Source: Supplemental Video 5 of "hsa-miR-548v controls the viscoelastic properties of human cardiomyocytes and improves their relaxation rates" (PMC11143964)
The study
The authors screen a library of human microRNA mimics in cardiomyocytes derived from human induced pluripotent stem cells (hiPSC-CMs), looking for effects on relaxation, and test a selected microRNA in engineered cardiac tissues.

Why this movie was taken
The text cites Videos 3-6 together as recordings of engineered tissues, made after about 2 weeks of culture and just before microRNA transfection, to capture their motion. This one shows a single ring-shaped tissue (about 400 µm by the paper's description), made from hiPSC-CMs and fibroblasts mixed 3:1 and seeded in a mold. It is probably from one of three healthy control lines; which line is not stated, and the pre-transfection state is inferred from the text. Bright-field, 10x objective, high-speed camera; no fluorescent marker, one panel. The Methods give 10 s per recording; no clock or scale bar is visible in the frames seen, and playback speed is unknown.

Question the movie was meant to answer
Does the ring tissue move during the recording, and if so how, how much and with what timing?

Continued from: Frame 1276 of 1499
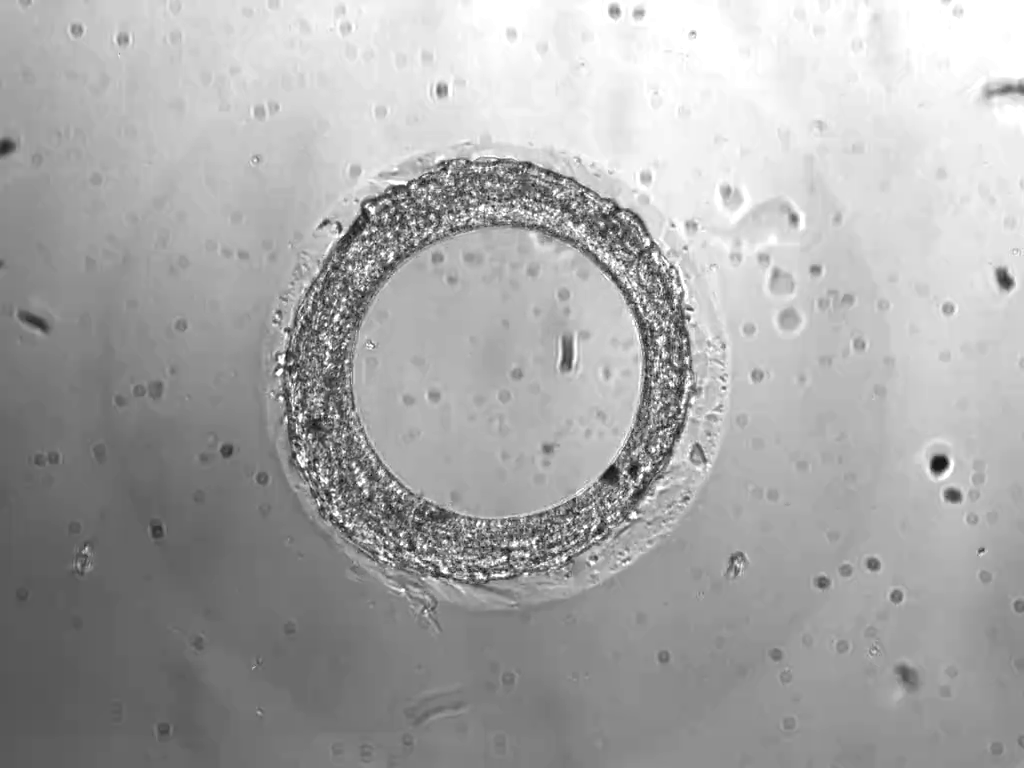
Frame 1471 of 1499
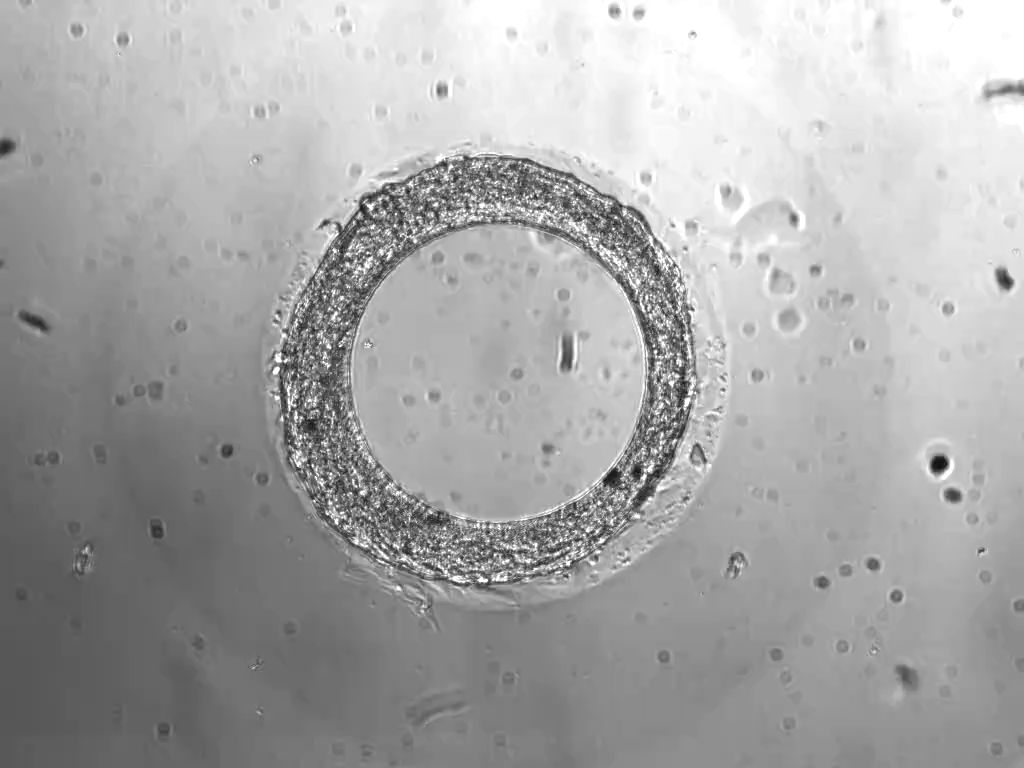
The cardiomyocytes shed the last tension of the sixth beat, and the ring rests in diastole again. Its opening regains the final 2% or so in diameter, nearly all by about frame 1300, then the wall and inner border hold still through 1471, about 1.1 s at the assumed rate. No extra beat as long as the earlier ones appears, though a brief or local twitch could be missed.

The last re-lengthening again carries the border slightly farther on the thinner-walled side, by roughly a fifth more than on the opposite side. The asymmetry therefore repeats from beat to beat, which keeps alive the idea that the thinner wall stretches last, although a small return shift of the whole ring would look the same.

Six beats have now ended at one resting length. Calcium removal and cross-bridge detachment therefore seem essentially complete before each new trigger, with no visible tension build-up at this slow rhythm. The motion still cannot say whether pacemaker cells or an external pulse sets it.

The 244-frame interval puts the seventh onset near frame 1475-1478, so the recording should end around peak shortening, leaving six full relaxations to measure.

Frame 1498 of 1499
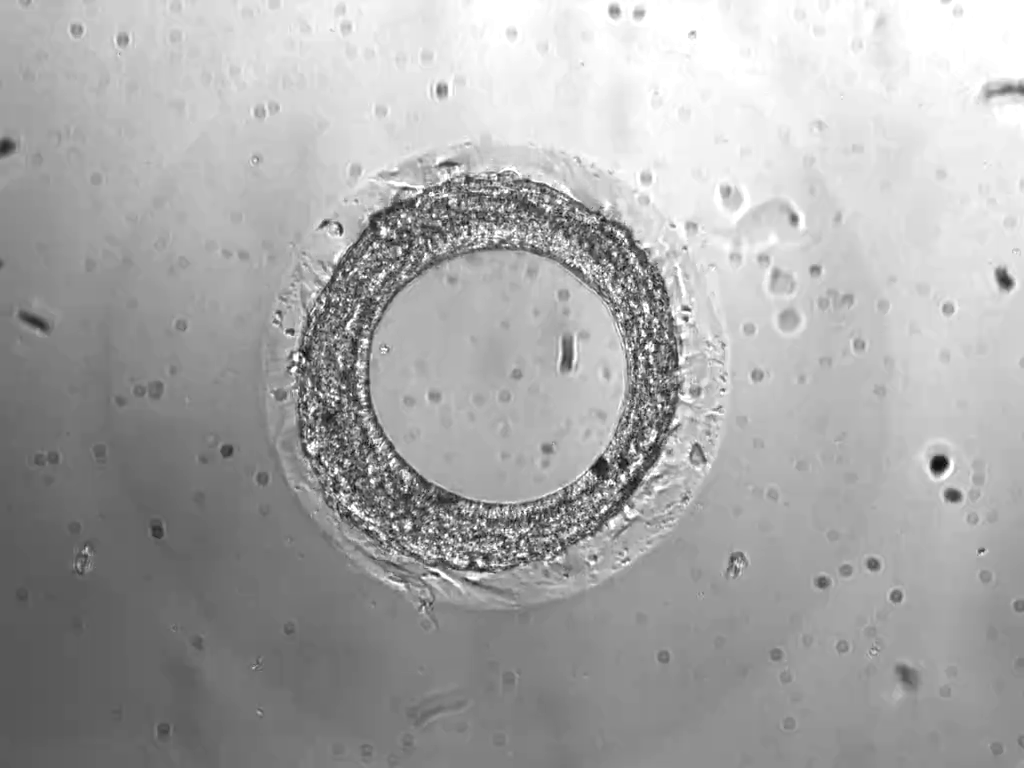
The cardiomyocytes fire a seventh time, slightly late, and the recording ends with the ring close to peak shortening. Its opening is still at diastolic size in frame 1480, where my prediction had contraction already under way. It is about 2% narrower by 1486, 6% by 1489, 10% by 1492 and 13-14% by 1498, staying nearly round as the wall thickens.

Matching stages come about 250 frames after the sixth beat's, against 244-246 for the preceding four intervals. This 2-3% wobble, echoing the longer first interval of about 252, leans toward intrinsic pacemaking, because an external pulse should be more exact; uneven frame timing could mimic it. Two other rings recorded in the same series beat at quite different intervals, about 118 and 99 frames, that also wander by 1-2%, and published rings of this design were measured beating spontaneously at about 0.58 Hz (PMC11001295). Both favour spontaneous beating. Contraction size seems unaffected, so calcium release probably stays similar.

Over the recording, the ring contracts seven times and relaxes fully six times, about 36 beats per minute at the assumed rate. That gives a repeatable baseline, though its calcium and force remain unmeasured.

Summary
Coupled cardiomyocytes in a fibroblast-containing ring shorten nearly together, narrowing the opening while the wall thickens. In such tissue, an action potential spreading through gap junctions triggers calcium release and cross-bridge pull. Relaxation follows calcium removal and cross-bridge detachment, helped by elastic recoil, probably including that of a soft core inside the opening: a fine speck well inside it is carried inward about half as far as the wall. Published rings of this kind form around a deformable hydrogel pillar (PMC11001295).

Seven contractions begin near frames 1, 253, 498, 742, 988, 1233 and 1483, or about 0, 1.7, 3.3, 4.9, 6.6, 8.2 and 9.9 s if the recording lasts 10 s. Each narrows the opening by about 15% in diameter within roughly 20 frames (0.13-0.15 s); the seventh had reached 13-14% when recording stopped. After a brief hold, re-lengthening reaches halfway about 35 frames (0.23 s) after onset and is complete to within a few tenths of a percent, through a short slow tail, by about frame 60 of each cycle (0.4 s). The ring then rests for about 1.2 s. Six complete relaxations return to the same length, so no diastolic shortening visibly accumulates.

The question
Yes, the ring moves: it beats as a whole, roundly and repeatedly, about 36 times per minute (0.6 Hz) at the assumed rate. The opening narrows by about 15% and the outer muscle border by about 8%. Frames 1 and 730 show rest, 1498 shows contraction near peak, and 289 and 1030 catch re-lengthening. Intervals are about 252, 245, 245, 246, 244 and 250 frames.

The movie answers clearly whether, how and how far, relative to resting size, the ring moves. It answers timing only partly: intervals in frames are clear, but seconds depend on the assumed 10 s. That assumption gives a rate close to the 0.58 Hz reported for spontaneously beating rings of this design at day 14 (PMC11001295). The movie cannot measure force or calcium, identify the trigger, or show any microRNA effect.

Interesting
1. Beat intervals vary by 2-3%, with the first and last longer than the four between. This probably reflects intrinsic pacemaking rather than external pulses: two other rings of the series beat at about 118 and 99 frames, with 1-2% wander. Moderate confidence, because frame timing could be uneven. Test with timestamped recordings, voltage mapping and an If blocker such as ivabradine.

2. Relaxation begins with a hold, then accelerates and tails off. The hold may depend on action potential and calcium duration, and the fast phase on cooperative thin-filament shutdown and recoil; isolated myofibrils also relax in a slow, then a fast phase (PMC7932984). The pattern is fairly certain, its causes less so. Test with simultaneous calcium and motion imaging, slowing SERCA or altering detachment with a myosin modulator.

3. The outer skirt's edge is a nearly fixed circle centred on the ring, while strands between it and the muscle fold and flatten. In published rings, fibroblasts form a basal layer on the glass beneath the muscle (PMC11001295), so the skirt may be that layer, adding load, or the floor of the mold trough. High confidence in the motion, low to moderate in identity. Test by staining collagen, vimentin and troponin, then cutting the strands and remeasuring shortening.

